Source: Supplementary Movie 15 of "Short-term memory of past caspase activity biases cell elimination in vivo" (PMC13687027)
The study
The authors film the pupal notum of living Drosophila, a single-layer epithelium on the back of the thorax in which many cells die and are extruded during metamorphosis. They ask what decides whether a cell with active effector caspases dies or survives.

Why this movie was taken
Diap1 is an inhibitor of apoptosis. The authors made a knock-in line in which the endogenous protein is tagged with mScarlet, to follow its level in the tissue. No optogenetic stimulation or RNAi is used here. Three panels show the same field: E-cad::GFP (cell contours, left), DIAP1::mScarlet (middle) and the merge (right; E-cad green, Diap1 magenta). Frames are probably local z-projections, as in the paper's other movies, where anterior is left and posterior right. The printed clock runs from 00:00 to 20:00 hr:min over 121 frames, so about 10 min per frame. Filming starts at about 16 h after pupal formation according to the genotype table. The length of the scale bar was not found.

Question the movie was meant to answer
How is Diap1 protein distributed across the notum, and does its level change with time?

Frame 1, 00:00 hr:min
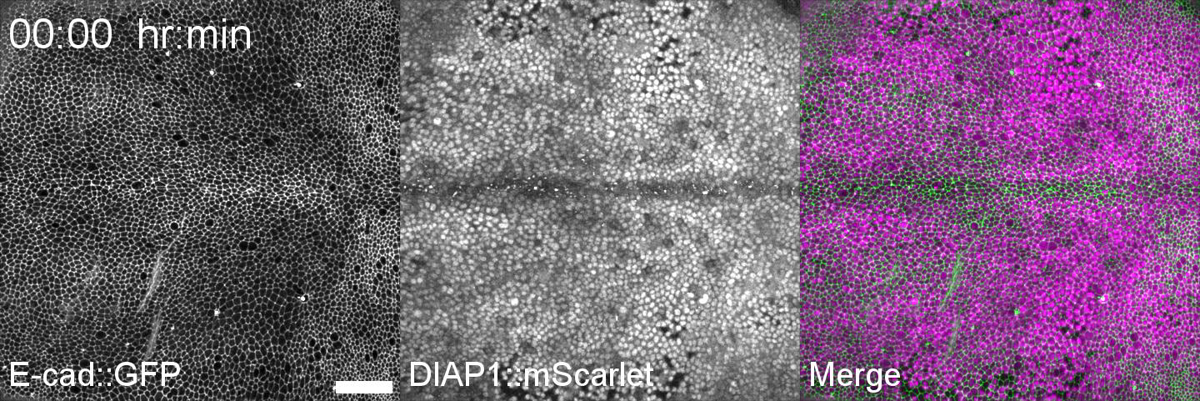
The pupal notum is a single sheet of epithelial cells joined by E-cadherin belts, and during metamorphosis it loses many cells by caspase-dependent extrusion while staying sealed. Diap1 is a brake on this death: it binds and ubiquitinates the initiator caspase Dronc and also restrains the effector caspases, until proteins such as Hid and Reaper drive its removal. Because mScarlet sits on the endogenous protein, the signal reports the balance of Diap1 synthesis and degradation, so the movie can ask whether some regions start with a weaker brake, and whether it changes with time.

At the start, the junctional network is continuous, and scattered large, rounded apices are probably cells entering mitosis. Paired E-cadherin-rich spots ringed by radiating junctions are probably large sensory organs, and a very bright Diap1 cell already sits beside each posterior one. Diap1 is present in nearly all cells, but unevenly: neighbours differ, small groups spaced across the sheet are poorer, broad patches on both sides are richer, and a narrow band along the midline is distinctly poorer, with small bright puncta. E-cadherin remains clear there, so the cells have not gone, though a different cell depth in the projection could lower the signal. Other work finds elimination more frequent at the midline than outside it (PMC12992536), so low Diap1 might sensitise it; one frame cannot show that.

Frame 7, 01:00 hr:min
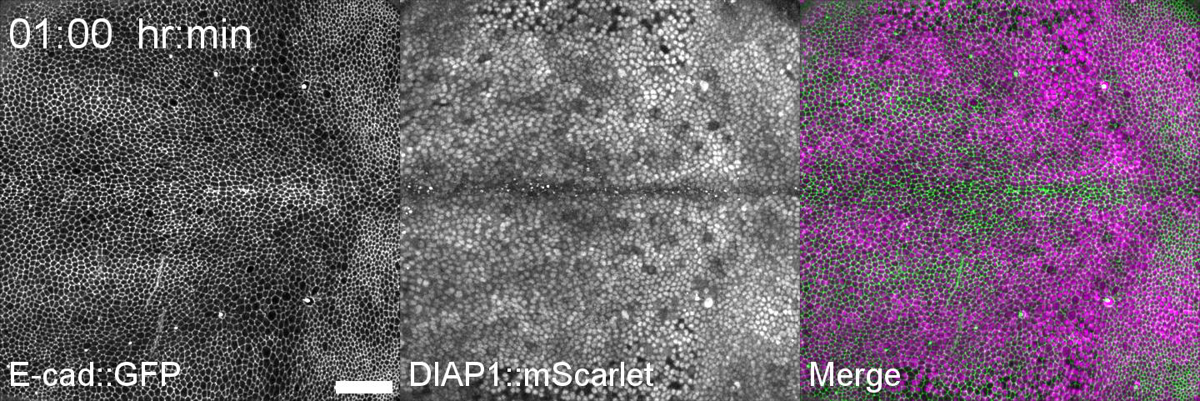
The tissue is letting a burst of cell division ebb while its Diap1 pattern holds and its overall signal slips. Rounded apices appear and vanish within one or two 10 min steps, and one adjacent pair at the start has gone a frame later, which supports mitosis and cytokinesis rather than death. Far fewer remain by 01:00. The junctional network stays sealed, and I cannot identify a definite extrusion.

Diap1 signal falls by roughly 10–20% within the hour in most regions alike: rich rows, lateral tissue and midline. The midline stays the poorest zone throughout, so this is a sustained regional difference rather than a momentary dip. E-cadherin signal does not fall with it, so a general loss of focus is unlikely, but mScarlet bleaching would look the same as reduced synthesis or faster turnover.

The very bright Diap1 cells beside the posterior large sensory organs keep their signal at matching positions on both sides, so these bristle lineages already hold a high-Diap1 state. In other work, bristle precursors tune Diap1 turnover to use caspases without dying. Scattered Diap1-poor cells and small groups elsewhere in the sheet also persist.

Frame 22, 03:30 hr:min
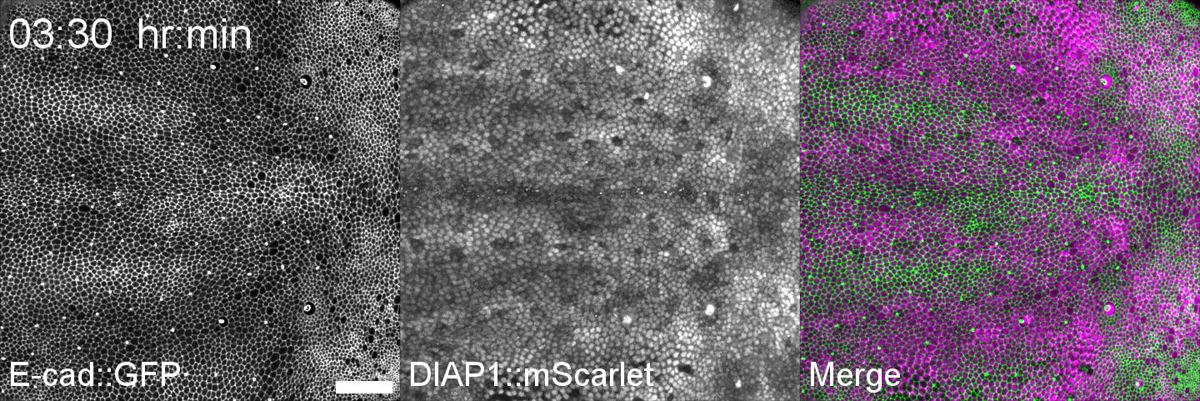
The notum is sharpening a regional Diap1 pattern while its sensory lineages mature. Diap1 settles into anterior-posterior stripes: the midline stays poor, though its edge softens as neighbouring cells dim, and a lower band emerges on each side where E-cadherin is relatively stronger. These flanking bands lose about a fifth of their signal after 01:00, whereas the rows between them and the midline lose less than a tenth and begin to recover after about 02:20. Two richer clusters persist beside the posterior midline. Uniform bleaching alone cannot explain such divergence; local differences in synthesis or turnover are likely, although cell depth could contribute.

Small E-cadherin-rich apices become conspicuous in spaced rows from about 01:20–01:50, probably microchaete precursors and their daughters. Most of them sit on cells poorer in Diap1 than their surroundings (25 of 30 apices at about 03:30), so the isolated Diap1-poor cells and small groups are largely these lineages. By contrast, the large posterior organs keep very bright Diap1 cells, now surrounded by a poorer halo.

Rounded apices become frequent again posteriorly, especially in the posterolateral tissue by 03:00–03:30, so a further set of divisions is under way there. The sheet remains sealed, and no extrusion can be assigned confidently to low-Diap1 cells.

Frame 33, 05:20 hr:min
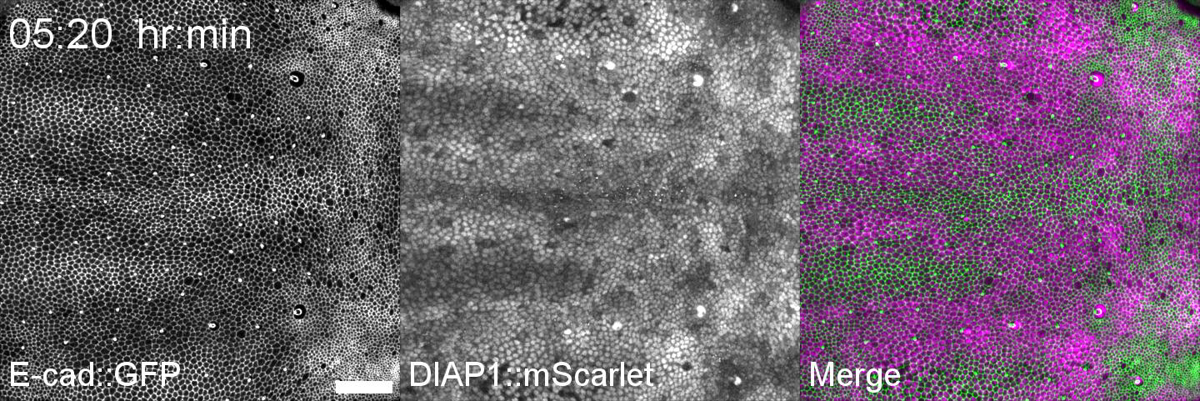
The notum is deepening its regional Diap1 differences, because the rich tissue gains signal while the low bands do not. The rows beside the midline rise by about 10–15% and the lateral tissue by nearly a fifth, whereas the two flanking bands, lowest anteriorly, stay level or dim slightly. A rise cannot be bleaching, so these cells probably make more Diap1 or degrade less, though depth could still contribute. If the brake is really weaker in the bands, these cells should need less caspase activation to die, yet their junctions remain continuous and I cannot identify a definite extrusion.

The sheet also begins to flow anteriorly: the large sensory organs move by one to two cell diameters, and the anterior epithelium moves faster than the posterior, so the scutum is starting to stretch along its length.

The spaced Diap1-poor cells become fewer, while small bright Diap1 cells start to appear at scattered sites by 05:20. Apices of microchaete lineages that lay over Diap1-poor cells at 03:30 now have nearly the same Diap1 as their surroundings, so these lineages are leaving the low state.

Posteriorly, rounded apices keep turning over, most often around 04:00, then become sparser near the midline, where cells are smaller by 05:20. This fits a late division wave reaching its end there.

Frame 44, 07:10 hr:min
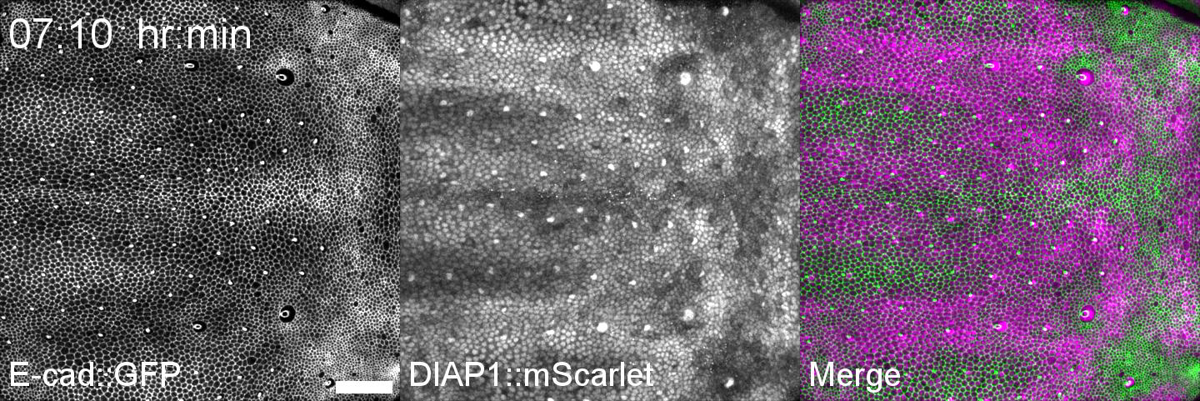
The microchaete lineages now switch broadly to a high-Diap1 state. The few bright cells near the midline at about 06:00 are joined by others farther out, including inside the low-Diap1 bands, until by 07:10 about half of the sites are clearly bright and form spaced rows matching the E-cadherin-rich apices. Most of these same lineages were poorer in Diap1 than their neighbours at 03:30, so cells of one lineage go from low to high, and cell identity overrides regional level. Individual sites brighten within a few frames, so new synthesis or stabilisation of Diap1 is likely, perhaps in differentiating shaft or socket cells, though cell bodies moving into the projected depth could contribute. More Diap1 would probably protect these cells while they use caspases or grow.

Ordinary epithelial cells keep the striped pattern, with the midline and flanking bands still poor, while lateral tissue gains another tenth or so. The whole scutum keeps flowing anteriorly, by about two cell diameters at the large organs and farther at the front.

Rounded apices at the posterior edge become scarcer, consistent with divisions ending. The junctional sheet remains continuous, with no extrusion I can confidently identify.

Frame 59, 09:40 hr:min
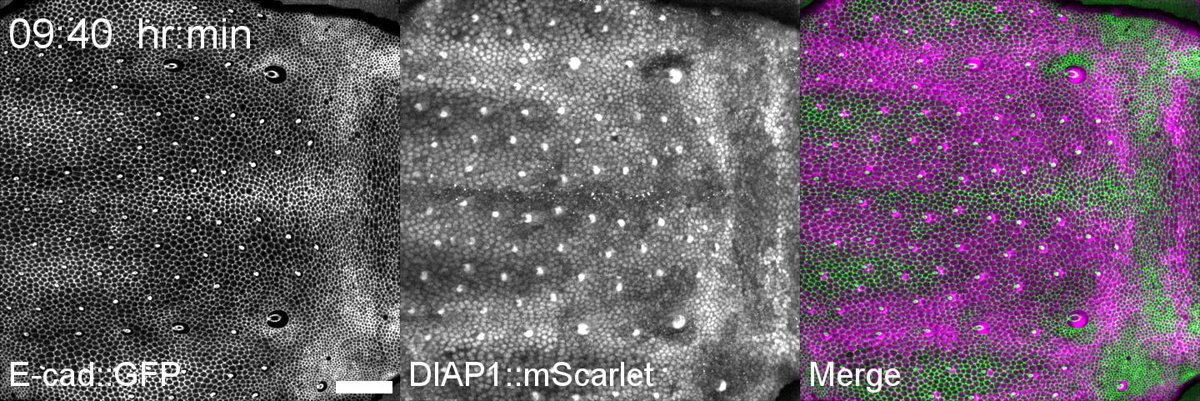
The microchaete lineages carry their switch to high Diap1 across most of the visible notum. About three quarters of the sites are clearly bright by 09:40, and cells that were small points at 07:10 become bodies about twice as large in area, still in spaced rows and still crossing the low bands. Growth of the shaft and socket cells probably contributes, because the large posterior organs also widen around their E-cadherin-rich centres.

One site lateral to the midline runs late. There a strikingly Diap1-poor cell rounds up at 08:20 and splits into two Diap1-poor daughters at 08:30, and an E-cadherin-rich apex appears beside them at 08:40. It is probably a delayed bristle precursor, caught in the low-Diap1 state that its neighbours have left.

Ordinary epithelial cells keep a poor midline and flanking bands, but the rows between them dim by nearly a tenth, so the contrast begins to soften there. Lateral tissue holds its level, which argues against bleaching alone. The scutum continues to flow anteriorly, the front farther than the back. At the posterior, the patchy signal resolves into a poor transverse trough between two richer bands, probably as tissue flow or folding near the scutum-scutellum boundary aligns the cells; depth may exaggerate it.

Diap1 puncta persist in a line along the posterior midline; they could be cell debris or protein-rich vesicles. The sheet stays continuous, with no definite extrusion linked to low Diap1.

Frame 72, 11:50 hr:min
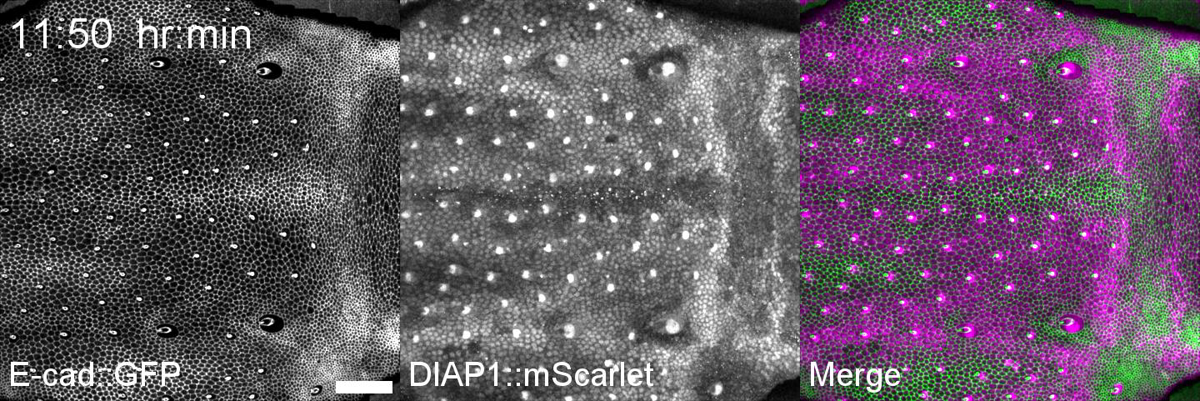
The notum's Diap1 pattern is beginning to flatten, because lateral tissue and the rows beside the midline dim by about a tenth or more while the midline and flanking bands barely change. The decline is gradual, and bristle-lineage cells stay bright, so lower synthesis or faster turnover in the epithelium is plausible. Those bright cells are probably too saturated to rule out bleaching. The midline remains a clear low zone, and its puncta persist.

The more anterior pair of large sensory organs now follows the posterior pair. From about 10:40 a Diap1-poor halo forms around each, while their E-cadherin-rich centres widen and the bright body becomes broader and softer. Probably the growing shaft and socket cells push neighbours aside or deeper, so the halo need not mean Diap1 loss. The anterior flow of the scutum continues but slows.

The late-dividing site lateral to the midline stays Diap1-poor for the whole two hours, directly beside its small E-cadherin-rich apex. It is probably a delayed microchaete organ still in the low state, not a dying cell, since it neither shrinks away nor loses its apex. About nine tenths of the other sites are bright. The junctional sheet stays continuous, so I still cannot link low Diap1 to death here.

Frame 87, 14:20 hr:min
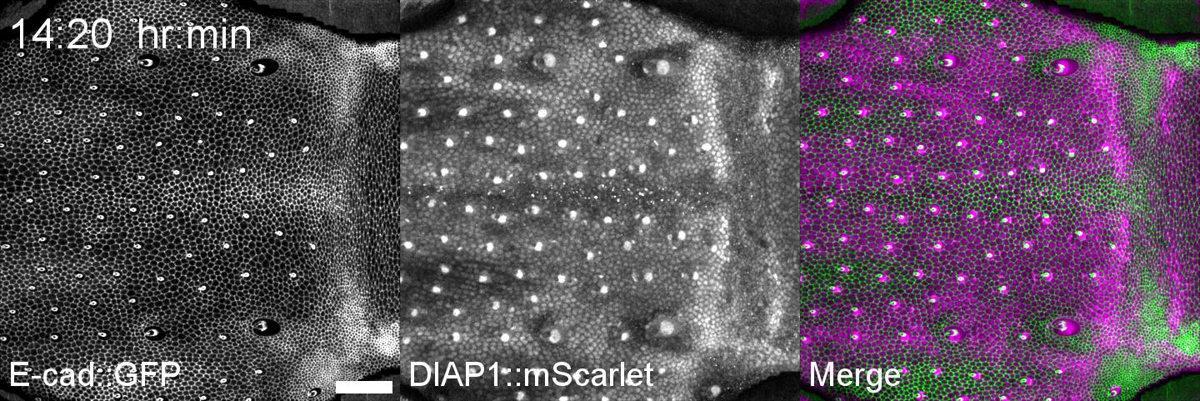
The notum has reached a slow phase in which the tissue deforms more than its Diap1 pattern changes. The large sensory organs keep drifting anteriorly, more slowly than before, and the more anterior pair moves farther than the posterior pair, so the gap between them widens by about a tenth. The scutum is probably still stretching slightly along its length while the posterior boundary stays put. Diap1 remains poor at the midline, where puncta persist, and in the flanking bands, most clearly anteriorly. Elsewhere the scutal epithelium is fairly even, and microchaete cells stay bright.

The large sensory organs now lose some of their intense Diap1 signal, becoming broad, greyer bodies. Their Diap1 may be diluted as shaft and socket cells grow, or these cells may be moving deeper. Behind the scutum, the richer posterior band shrinks to lateral patches, consistent with falling Diap1 or folding.

The delayed microchaete site lateral to the midline fades toward the level of its neighbours by 14:20, while its E-cadherin-rich apex persists and grows, so the organ has survived its low-Diap1 phase. Low-band cells keep continuous junctions, so reduced Diap1 alone does not appear sufficient to cause rapid, widespread death here.

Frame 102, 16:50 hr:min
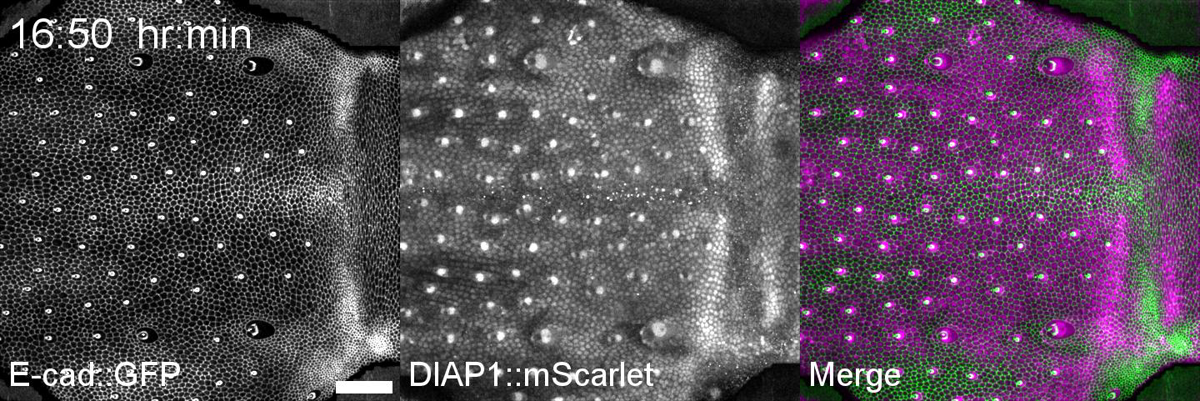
The notum is holding its epithelial Diap1 pattern at the front while the scutellar side of the scutum-scutellum boundary gains signal. On each side of the midline the bright band on the posterior scutal edge stays compact and nearly constant, and the scutellar patches behind it lengthen and brighten, separated by a Diap1-poor, E-cadherin-rich trough. The cells are probably packing and folding along the boundary, although local stabilisation of Diap1 could add to it.

The midline now differs less from neighbouring scutal tissue, mainly because its neighbours have dimmed, while its puncta persist in a narrow line. Anterior flanking bands remain low.

The delayed microchaete site lateral to the midline now turns bright, from about 15:00 to 16:20, six to seven hours after its precursor divided. This completes a low-to-high Diap1 switch within a single organ.

Many other microchaete cells, especially medially and posteriorly, lose intensity, and a smaller Diap1 body becomes clearer beside many of the large ones. These pairs keep the same arrangement from frame to frame, so they are probably two cells of the same organ. The bristle cells may be repeating the large organs' earlier decline through growth, dilution or depth change. Scutal junctions remain continuous, with no extrusion I can assign confidently.

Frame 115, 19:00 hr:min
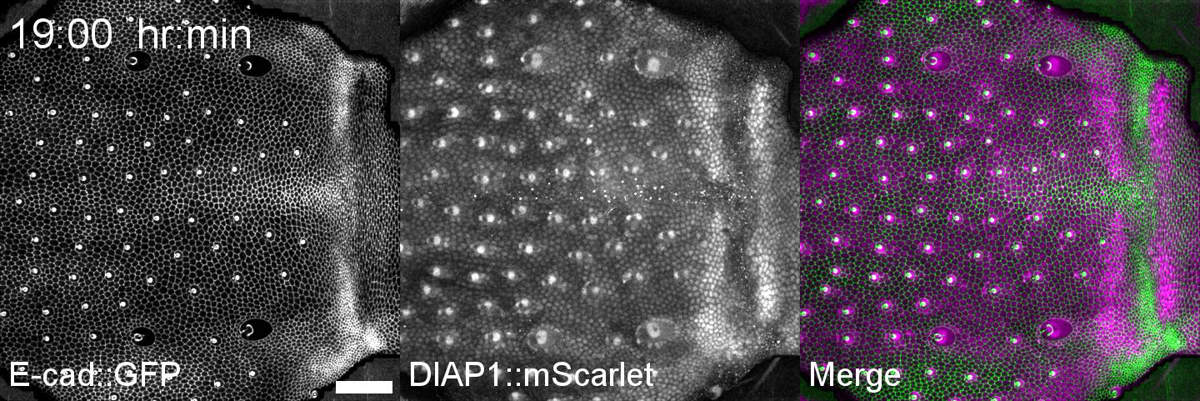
The notum is now remodelling mainly at the scutum-scutellum boundary, where Diap1 signal shifts backward. The posterior scutal band softens and dims, mostly after 18:00, while the scutellar band brightens and extends toward the midline. Between them, the E-cadherin-rich trough persists. Such opposite changes in adjacent cells argue against bleaching alone; the fold is probably deepening and changing which cell depths are sampled, though local changes in Diap1 turnover remain possible.

In the scutum, microchaete organs increasingly show a compact bright body beside a broader, dimmer one, often just anterior to the E-cadherin-rich apex. They are probably cells of the same organ, separating further in size or depth.

The epithelial stripes stay weak: the posterior midline matches or slightly exceeds its neighbours, while anterior flanking bands remain lower. Many bright midline puncta return to nearly the same place 10 min later, more often than in the early hours, so a good part are probably held in or under the sheet, as vesicles or lodged debris. Less stable structures join them: thin curved threads lie near the midline by 18:10 and a diffuse glow spreads beside it. These may belong to mobile cells beneath the sheet. Junctions stay continuous, and I cannot assign an extrusion to low-Diap1 cells.

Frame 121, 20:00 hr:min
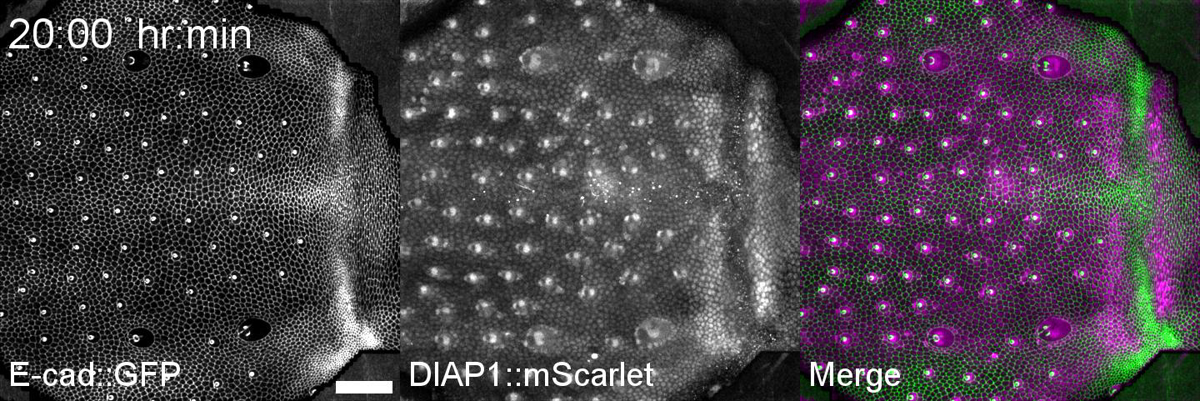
The notum ends the movie with a general dimming and a boundary that is still changing shape. Scutal Diap1 signal falls by about a tenth over the last hour, continuing a steady decline; the scutal edge band and much of the scutellar band fade further, and the outer parts of the scutellar band narrow, while moderate Diap1 signal spans the midline behind the E-cadherin-rich trough. E-cadherin signal also slips, so bleaching or depth may account for part of this. Cells on the fold's flanks are probably still tilting, so their change need not be altered Diap1 turnover.

Near the posterior midline, the diffuse Diap1 glow waxes and wanes over 10 min steps and becomes granular at 20:00. Several thin curved threads and a rounded bright body come and go beside the midline within 10–30 min. These are probably mobile cells or debris beneath the sheet, whereas many of the puncta hold their places. Microchaete organs keep their paired Diap1-rich bodies.

Over 20 hours, Diap1 was patterned by both position and cell identity: the early poor midline and flanking bands later flattened, while bristle lineages went from low to high. Between 10:00 and 20:00, patches of midline bounded by the same microchaetes went from 260 to 241 cells, against no loss laterally. The difference is close to counting error, so the movie does not firmly link low Diap1 to individual extrusions.

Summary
The pupal notum is a sealed epithelium in which Diap1 restrains Dronc and effector caspases, so its level should help set how much caspase activity a cell tolerates. At 00:00 nearly all cells contain Diap1, but the midline is poor and the posterior large sensory organs already hold very bright cells. Signal falls almost everywhere until about 02:20. By 03:30–05:20 two further low bands flank the midline, strongest anteriorly, because rows and lateral tissue regain Diap1 and the bands do not. Rounded, probably mitotic apices ebb by 01:00, recur posteriorly around 04:00 and become scarce by about 07:10. From about 03:30 the scutum flows anteriorly and stretches, slowing after about 11:00. Microchaete lineages start poorer in Diap1 than their neighbours, then turn bright, mostly between about 05:20 and 09:40, even inside low bands, so cell identity can override position. One delayed site divides at 08:30 and turns bright around 15:00–16:20. From about 09:40 the richer epithelium dims and the stripes gradually flatten. The large organs lose intensity by 14:20, probably as their shaft and socket cells grow or move deeper. From 16:50 to 20:00 the scutum-scutellum boundary remodels, probably by folding. E-cadherin contours stay continuous, and I could not confidently assign any extrusion.

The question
The movie answers this partly. Diap1 distribution is clearly uneven: the midline is poor at 00:00, flanking bands are poor at 05:20 and 09:40, and bristle-lineage cells are rich by 09:40. Relative levels also change: the anterior midline goes from about two thirds of the neighbouring rows to parity at 20:00, the stripes strengthen and then weaken, and bristle cells rise and some later dim. The recovery of rows and lateral tissue between about 02:20 and 07:10 cannot be bleaching. Whether the later epithelial decline is real is unclear, because E-cadherin signal falls by a similar fraction after 09:40, and bleaching, cell depth, projection and display scaling are uncontrolled here. The signal also cannot separate synthesis from degradation. In the authors' caspase-sensor movie (Movie 1), activity concentrates at the midline and scutum-scutellum boundary, where Diap1 is also low here, but shows no clear pair of stripes like the flanking bands. Low Diap1 may sensitise cells, but does not by itself predict caspase activity. Between 10:00 and 20:00 midline patches lost about 7% of their cells and lateral ones none, close to counting error.

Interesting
First, bristle lineages switch from low to high Diap1: 25 of 30 apices traced back to about 03:30 sat on Diap1-poor cells, 20 of these were clearly rich by 09:50, and the delayed site shows the whole sequence in one organ. High Diap1 may protect differentiating cells. The switch is clear; which daughter cell carries it is not. Shaft and socket markers, plus Diap1 knockdown there, would test it.

Second, the midline, flanking bands and boundary trough combine low Diap1 with relatively strong E-cadherin. Shared patterning or smaller, differently tilted cells could cause this. The association is fairly clear, but its cause is not. Full z-stacks with a uniform cytoplasmic reference and per-cell measurements would separate level from geometry.

Third, midline Diap1 puncta persist throughout, and late in the movie many hold their places for at least 10 min, while threads and a fluctuating glow beside them come and go from about 18:10. The puncta may be vesicles or lodged apoptotic debris and the threads mobile cells such as hemocytes; confidence is low. Faster deep imaging with hemocyte, lysosome and caspase markers would test this.

